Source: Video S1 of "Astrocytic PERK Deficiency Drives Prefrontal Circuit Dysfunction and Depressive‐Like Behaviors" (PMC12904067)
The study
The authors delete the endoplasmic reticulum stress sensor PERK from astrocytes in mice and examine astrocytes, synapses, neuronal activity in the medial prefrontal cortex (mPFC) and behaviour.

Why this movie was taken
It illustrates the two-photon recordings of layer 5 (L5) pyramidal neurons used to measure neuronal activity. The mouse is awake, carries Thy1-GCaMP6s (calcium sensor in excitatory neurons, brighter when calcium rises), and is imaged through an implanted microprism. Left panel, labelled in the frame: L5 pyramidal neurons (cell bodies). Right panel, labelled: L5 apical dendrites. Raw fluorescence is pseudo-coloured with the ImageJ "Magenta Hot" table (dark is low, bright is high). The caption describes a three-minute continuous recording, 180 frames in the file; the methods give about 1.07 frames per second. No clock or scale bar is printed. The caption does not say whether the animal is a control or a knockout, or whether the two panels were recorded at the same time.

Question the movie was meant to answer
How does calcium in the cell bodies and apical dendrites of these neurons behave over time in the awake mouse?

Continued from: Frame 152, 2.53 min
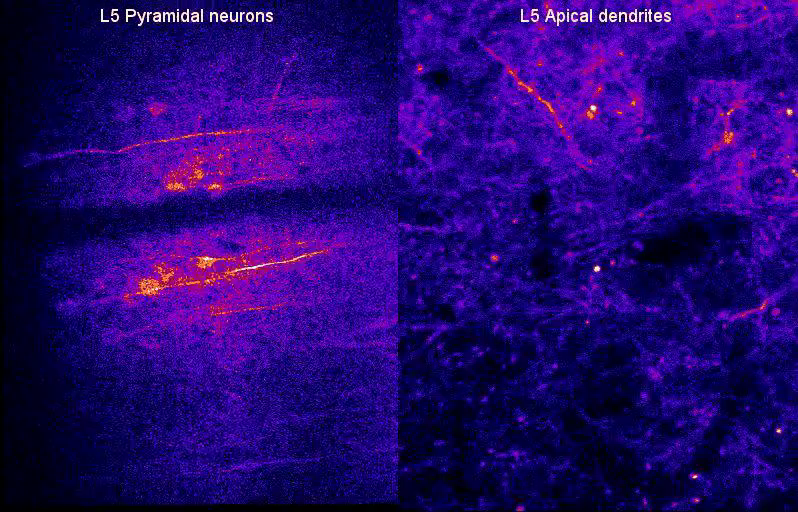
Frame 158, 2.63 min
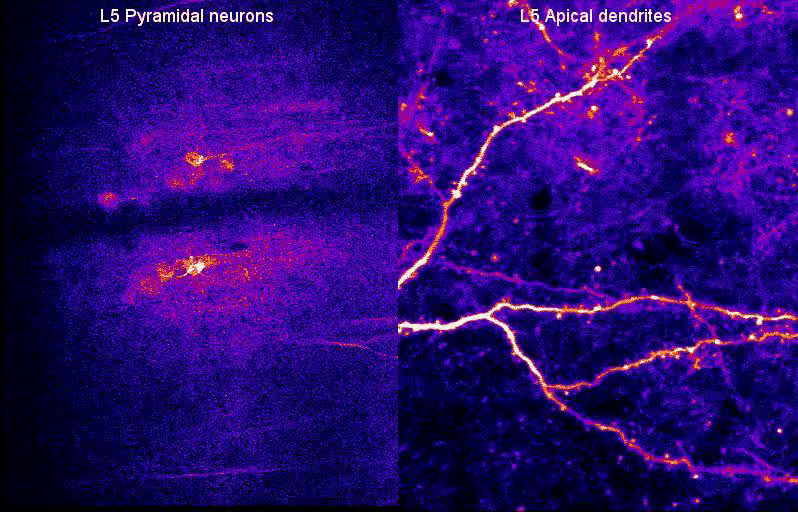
The same branched dendritic tree takes up calcium as a unit for the third time. Its parent, both daughters and the far fork emerge faintly from darkness together, then climb over about two seconds until the parent and first stretches saturate. The layout matches the tree of 0.00 and 1.44 min, branch for branch. The long oblique dendrite rises almost in step, as it did at 1.44 min, and the two were bright together at 0.00 min. Both are thickest at the same side of the field, so branches of one tuft sharing a dendritic calcium spike or back-propagated burst is the likelier reading; two neurons with strongly shared input cannot be excluded. Static spots hold, so this is not refocusing, and spines stud the lit shafts. A thinner dendrite and a short knobby segment had peaked earlier and are now dimming, so their events were separate.

Among somata, the bright trunk below the gap fades; before it does, it can be traced past the bright soma to a fainter one, its probable parent. Deep trunks and a soma above the upper cluster flare briefly, then after a lull cells on both sides of the gap brighten steeply within about two frames, closer to synchrony than the earlier staggered bursts.

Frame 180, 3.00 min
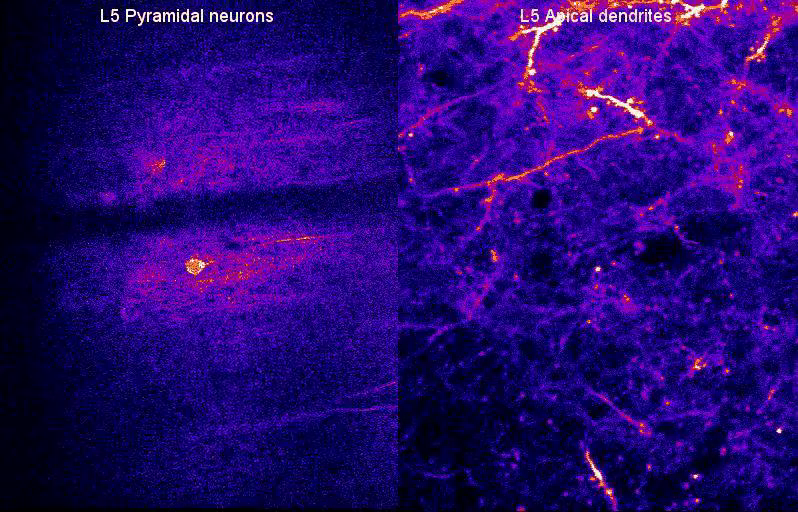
The branched tree and its oblique partner recover nearly in step, strengthening the case for a shared event. Both stay near saturation for about four seconds, then lose most signal within seven more. The thin daughters vanish before the parent, but they also started dimmer; relative to its own peak the far lower fork falls about as slowly as the parent, so faster clearance in fine branches is not clearly shown. Other dendrites then take over: branches beside the vessel-like gap that had been active together at 0.82 and before 1.98 min, then the segment near the small dark hole with its distant partner for a seventh joint event, and a compact spiny segment. By the end several more segments saturate while static spots hold, so this looks like another recruitment wave, probably from shared input.

Somata also keep alternating. One soma below the gap saturates repeatedly and its trunk lights, then it quiets and brightens again more weakly at the end, while a deep neuron with a long trunk and a cell beside the gap light between its bursts.

Over the recording, L5 activity is sparse and recurrent: mostly asynchronous somatic bursts, and branch-wide dendritic events in which fixed groups of segments relight together. Without genotype or a comparison, this cannot show an effect of astrocyte PERK.

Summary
Layer 5 pyramidal neurons integrate input and fire at the soma. Spikes can invade the apical dendrite, while synaptic input can trigger dendritic calcium spikes; GCaMP6s reports both as slow calcium rises. In this movie, somata mostly take turns, and the same cells fire repeatedly: one upper-cluster neuron saturates by 0.17, 1.02, 2.15 and 2.53 min. Overlap increases around 1.44 and 2.15 min, and by 2.63 min cells on both sides of the gap brighten within about two frames. Dendrites stay dark between events, then light along whole segments, often within one or two frames, and clear over roughly 2–13 seconds. Several segments flare nearly together around 0.49, 1.1, 1.34 and 1.98 min, and again at the end. These waves are partly repeats: much of the 0.49 min group returns at 1.34 min, and the 1.1 min group at 1.98 min. One branched tree and an oblique dendrite are bright together at 0.00, 1.44 and 2.63 min. The pattern suggests individually triggered bursts plus fixed groups of branches that fire as units, although spikes and dendritic events cannot be separated.

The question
Partly. The movie clearly shows that calcium in both compartments is transient and recurrent: dendrites bright at 0.00 min are dark by 0.44 min and bright again at 1.44 and 2.63 min. Somatic events are mostly asynchronous, often accompanied by trunk signal; dendritic events usually span whole visible branches and recur in the same company. The movie does not show spike rates or which compartment leads, because sampling is about once per second, GCaMP6s is slow and bright structures saturate. Fine grain persists between frames more in the dendrite panel than in the soma panel, so some time-smoothing there is possible and its rise and decay times are best read as upper limits. Simultaneous recording is not established, so the panels' events cannot be linked. Without genotype or a comparison, it says nothing about astrocyte PERK.

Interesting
Some dendrites repeatedly fire together. Two distant segments light jointly seven times, from before 0.22 min to 2.9 min, with nearly identical time courses (correlation about 0.95); the branched tree and oblique dendrite do so three times; and a wave of about nine segments at 1.1 min relights nearly complete at 1.98 min. In visual-cortex L5 neurons, tuft signals are dominated by transients shared across sibling branches (PMC6974354), so each group may be one neuron's tuft; neurons with shared input are the alternative. High confidence in the coupling, moderate to low in its cause; test by tracing a z-stack and correlating longer recordings.

Thin branches and trunks vanish before parents or somata (0.22, 1.51, 3.00 min), as faster extrusion from thin processes would predict. Low confidence within the tree, because thin branches start dimmer, the parent saturates, and matched declines differ little or inconsistently. It is somewhat better for trunk against soma, since slower somatic kinetics have been reported (PMC6974354). Test with unsaturated, faster volumetric imaging and by blocking extrusion.

Some trunks brighten without a bright soma, sometimes most strongly partway along (0.49, 1.02 min), and one does so twice in the same place. This could be a local dendritic spike, but tuft events without a somatic event were rare in visual cortex, about 1.4% (PMC6974354), so an out-of-plane soma is likelier. Low confidence; test by imaging soma and trunk of a sparsely labelled neuron together, with voltage imaging or somatic recording.

